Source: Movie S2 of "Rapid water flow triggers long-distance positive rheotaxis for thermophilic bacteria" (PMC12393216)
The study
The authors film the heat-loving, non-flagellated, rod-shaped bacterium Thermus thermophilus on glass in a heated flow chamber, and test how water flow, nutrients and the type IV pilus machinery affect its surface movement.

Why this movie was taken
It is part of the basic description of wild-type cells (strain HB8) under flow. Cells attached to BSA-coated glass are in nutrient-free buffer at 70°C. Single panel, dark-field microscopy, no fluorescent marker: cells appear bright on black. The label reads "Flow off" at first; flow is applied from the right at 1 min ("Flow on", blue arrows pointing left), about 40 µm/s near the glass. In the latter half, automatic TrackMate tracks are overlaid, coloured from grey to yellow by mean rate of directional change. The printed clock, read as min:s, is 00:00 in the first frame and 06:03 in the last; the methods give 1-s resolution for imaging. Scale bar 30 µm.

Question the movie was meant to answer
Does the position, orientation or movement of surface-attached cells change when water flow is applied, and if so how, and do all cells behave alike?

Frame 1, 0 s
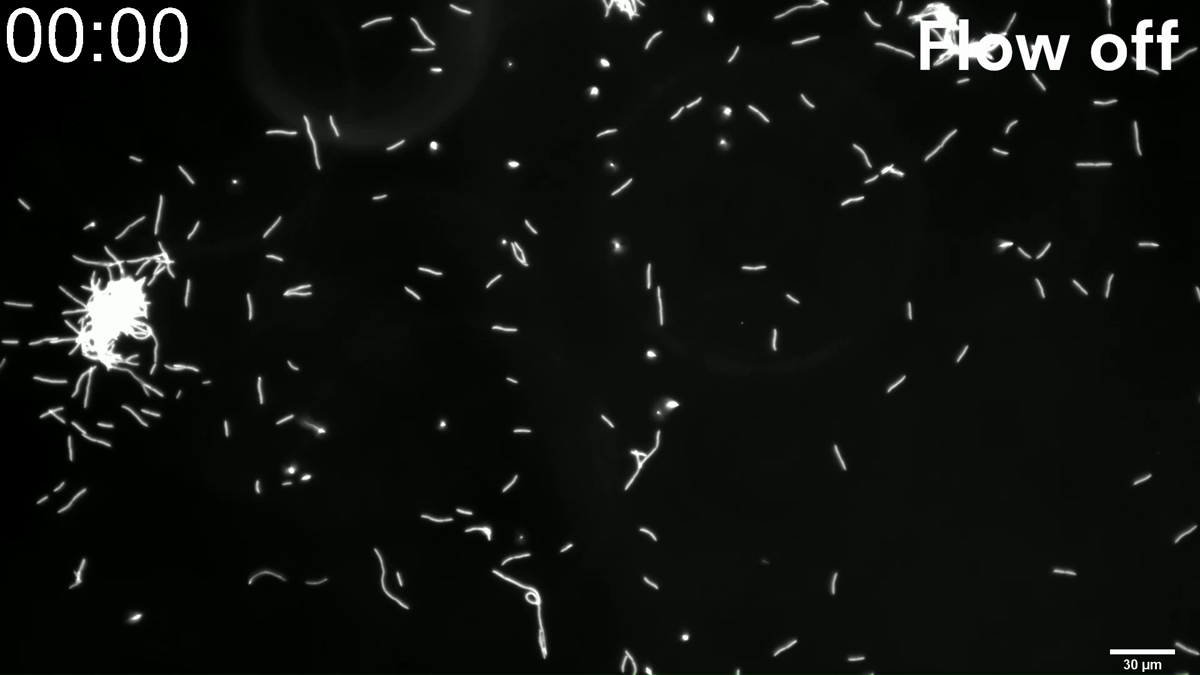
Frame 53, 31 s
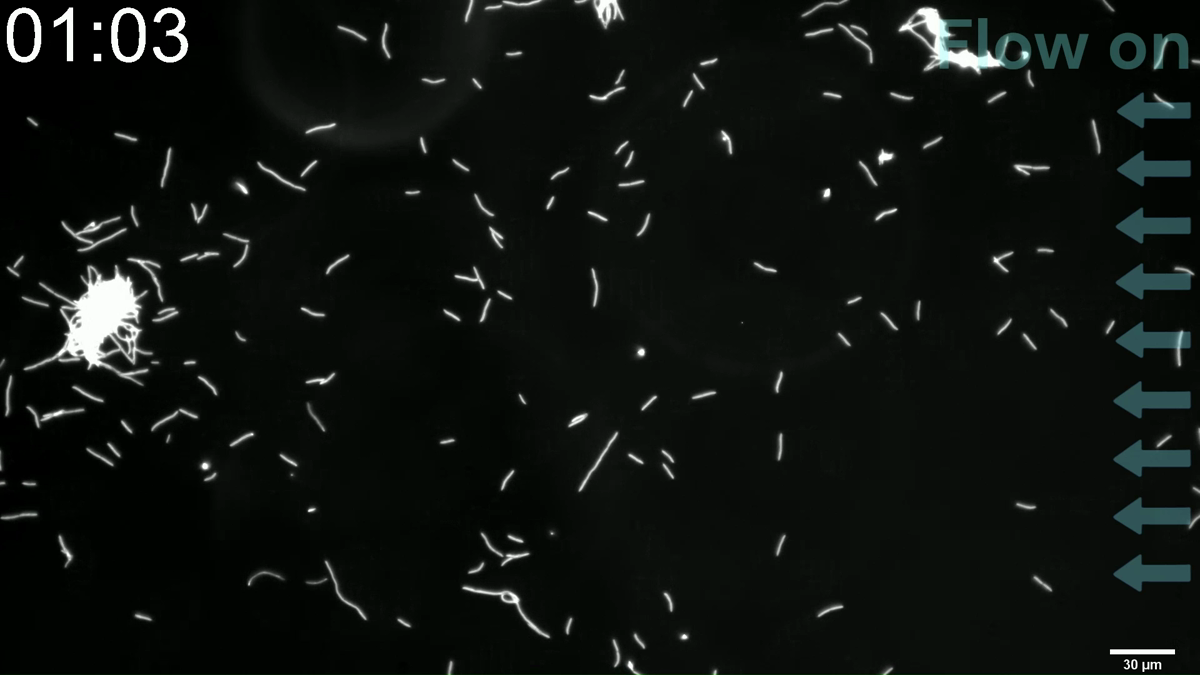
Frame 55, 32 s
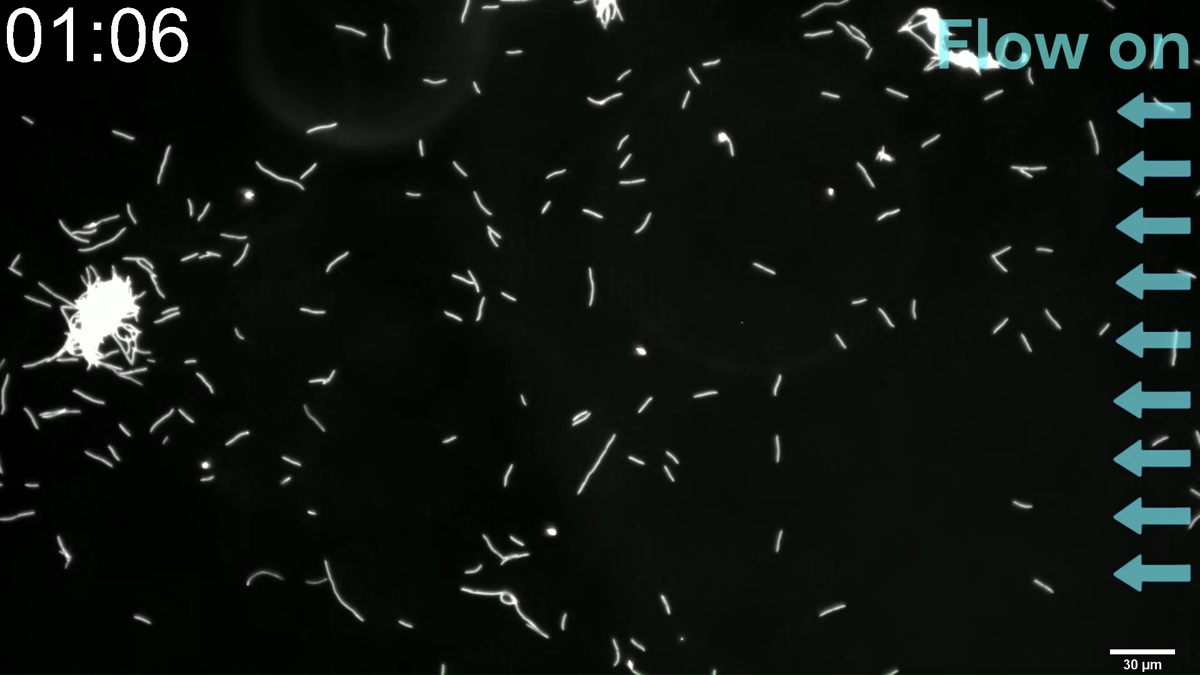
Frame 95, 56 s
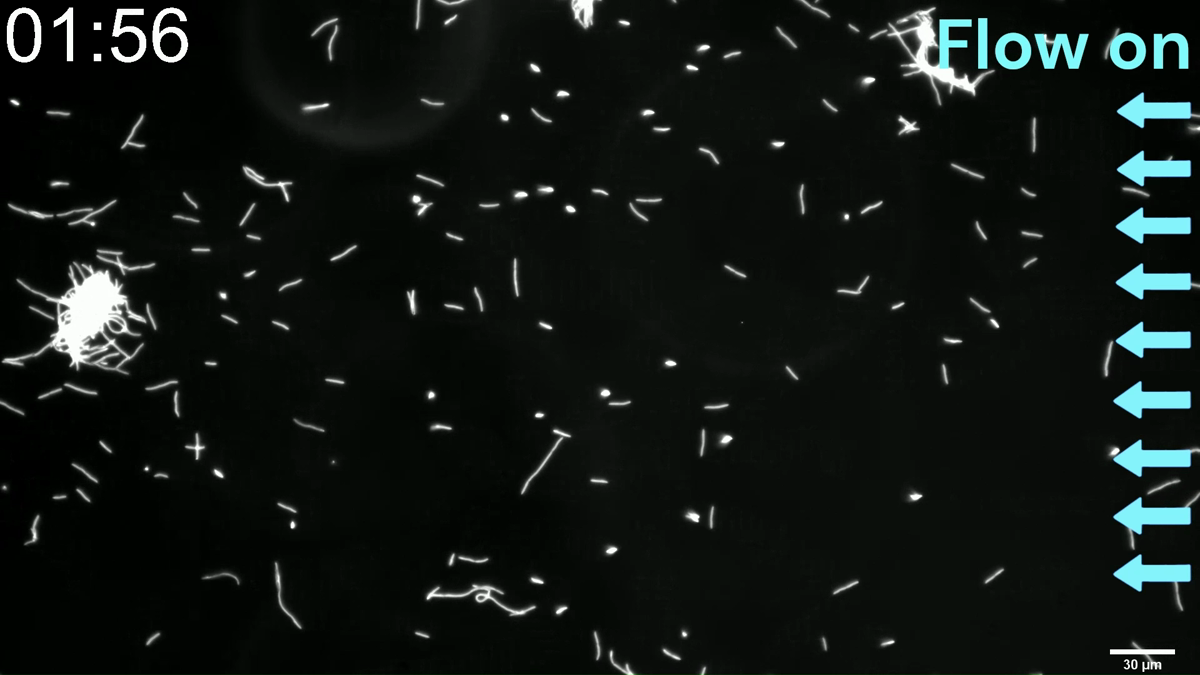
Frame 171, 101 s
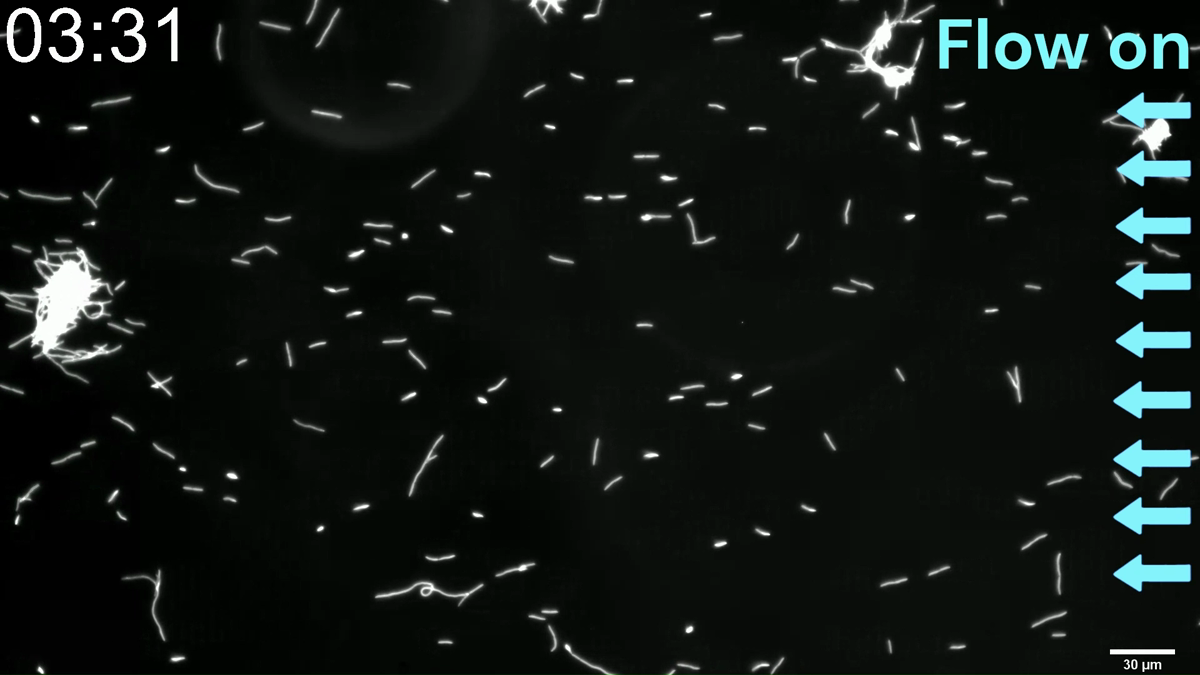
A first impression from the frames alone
Downstream slipping may be active pilus-driven travel rather than passive slipping. Seen: many flat rods already move broadside toward the later downstream side in nominally still buffer, at up to about 0.5 µm/s. After flow starts they keep the same posture, smooth tracks and general course at about 0.5-0.7 µm/s. That is close to the faster climbers' 0.4-0.6 µm/s and far below the roughly 40 µm/s water speed. The median downstream speed of followed rods rises only from about 0.12 to 0.26 µm/s. Known: retraction-deficient cells in another movie of this study stay almost in place under the same flow. Inference: the pilus cycle may set the pace, with flow adding a directional bias, for example by bending extended fibres downstream so that retraction pulls flat cells that way. The population would then disperse actively in both directions, instead of splitting into climbers and losers.

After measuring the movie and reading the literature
Flow slightly biases already crawling flat bacteria
In one field of heat-loving bacteria, flat-lying cells were already crawling before the pump started; when flow began their speed stayed the same and 22 of 29 shifted slightly downstream, but whether the water drags them or redirects their pulling fibres was not tested.

Not tested first: no opened movie varies shear for flat cells, shows pilus-less cells under flow, or shows pili during downstream travel. The mechanism is therefore inference.

What is seen: in one wild-type field, flat rods crawl at about 0.35 µm/s before the pump is marked on and at 0.27-0.39 afterwards. Followed across onset, 22 of 29 flat cells shift downstream, by -0.127 µm/s on average, while median speed stays at 0.33 then 0.32 and each cell largely keeps its earlier velocity (correlation 0.73). The same test at six other times gives no significant shift, so the change belongs to onset. The shift is smaller than the cells' own speed and tiny beside 40 µm/s water.

Travel depends on an active retraction system: 31 of 32 flat retraction-mutant tracks under flow stay below 0.04 µm/s along the flow. Nutrient-rich wild-type rods crawl at half speed and shift less, 22 of 30 cells, -0.035 µm/s. Simple dragging of inert rods is unlikely. Yet the mutants may just be glued down: the paper measures stronger attachment in ΔpilT2 vertical cells. A drift let through whenever a pilus releases fits at least as well as flow steering the pull, and velocities shift alike across the distribution.

Several results limit the idea. The nine paired crosswise cells alone show no significant change (6 of 9 downstream). Across all flat rods the downstream mean fades, since rods along the axis later move upstream. Many crosswise rods turn, so those left may be a selected set. In the independent wild-type panel only 1 of 4 crosswise tracks goes downstream with flow.

The baseline is also doubtful. Before flow, crosswise tracks go left 21 to 3, opposite to the slight rightward trend of along-axis rods. The chamber had been washed at the experimental flow rate, and the nutrient-rich 'Flow off' panel shows bodies streaming left. Residual flow in the nutrient-free field itself was not demonstrated.

The paper already reports twitching of flat cells, their downstream displacement, its absence without PilT1 and in rich medium, and pili at the leading pole; Figs 1-5 were opened, supplement images could not be. Pilus pulling plus drag is already modelled (PMC6787227). What remains is a careful before/after measurement, in one field, of a known kind of effect.

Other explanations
(a) Flow redirects pilus pulling downstream (first reader's mechanism): about 15%. For: crosswise vx changes over seconds, -0.17 at 56-60 s to -0.46 at 68-72 s, and speed is unchanged. Against: crosswise velocity shifts alike at all quantiles (-0.13 to -0.23; P=0.63 for a smaller shift in the fast tail than at the median, so a ceiling is not shown). In Fig 3 text, downstream-pointing pili of vertical cells look slack, perhaps detached and dragged; flat cells are not shown there.
(b) Purely passive slipping without the pilus cycle: about 5%. Against: same speed before flow; 31 of 32 retraction-mutant tracks still; little dependence on rod length (r=0.04 before, 0.11 early, 0.25 late; the late value mildly favours drag).
(c) Re-sorting: rods turn, and crosswise rods still present are those going downstream; about 25% as main cause of the later crosswise bias. For: falling crosswise counts, no significant paired crosswise change. Against: the paired all-flat onset shift follows the same cells.
(d) Residual or previous leftward flow in the 'off' minute, about 50% as contributor to the pre-flow bias (not exclusive). For: cross/along sign pattern; methods wash at 1 µl/s, the experimental rate; rich panel marked 'Flow off' has out-of-focus bodies moving left at about 7-55 µm/s. Against: none found in the nutrient-free field (weak negative), S5 WT shows no clear pre-flow bias.
(e) Stage drift or tracking artefact: under 5%; placebo onsets are flat and mutants nearly still.

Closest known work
Nearest: PMC12393216 (source, opened). Same: flat cells twitch without flow, go downstream with flow, stop without PilT1, pili at the leading pole. Left as new: paired onset measurement (22 of 29 cells shift, speed unchanged, placebo-tested) and the warning about the 'flow off' baseline.
PMC6787227 (opened by keyword): CFD-DEM model of twitching rods in shear, pilus pulling plus drag, isotropic without flow, drag dominating at high shear. Same principle; modelled for Pseudomonas, mainly upstream.
PMC12024867 (opened): same group's review; vertical-cell mechanism in the sections read, nothing on downstream flat cells.
PMC3683016 (search abstract only): non-retracting type I pili of E. coli extending under flow; a different mechanism.
Five searches showed no title or opening on flow-biased downstream twitching of flat rods.

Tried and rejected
Speed ceiling as proof of a motor limit: crosswise 5th percentile -0.67 to -0.80; the bootstrap cannot tell a ceiling from a uniform shift. Splitting cells by pre-flow direction (-0.02 against -0.16): regression to the mean can produce it. Free-drifter detector: found the coherent leftward bodies in the rich 'off' minute, but only scattered false links in S1 and in nutrient-free flow-on where 40 µm/s flow exists, so its negatives carry little weight. First S2 length classes mixed tilted upright with flat cells; redone in S4 with a 7.5 µm cut. First version of this report called S5 WT a repeat and the observation confirmed; both narrowed after recounting.

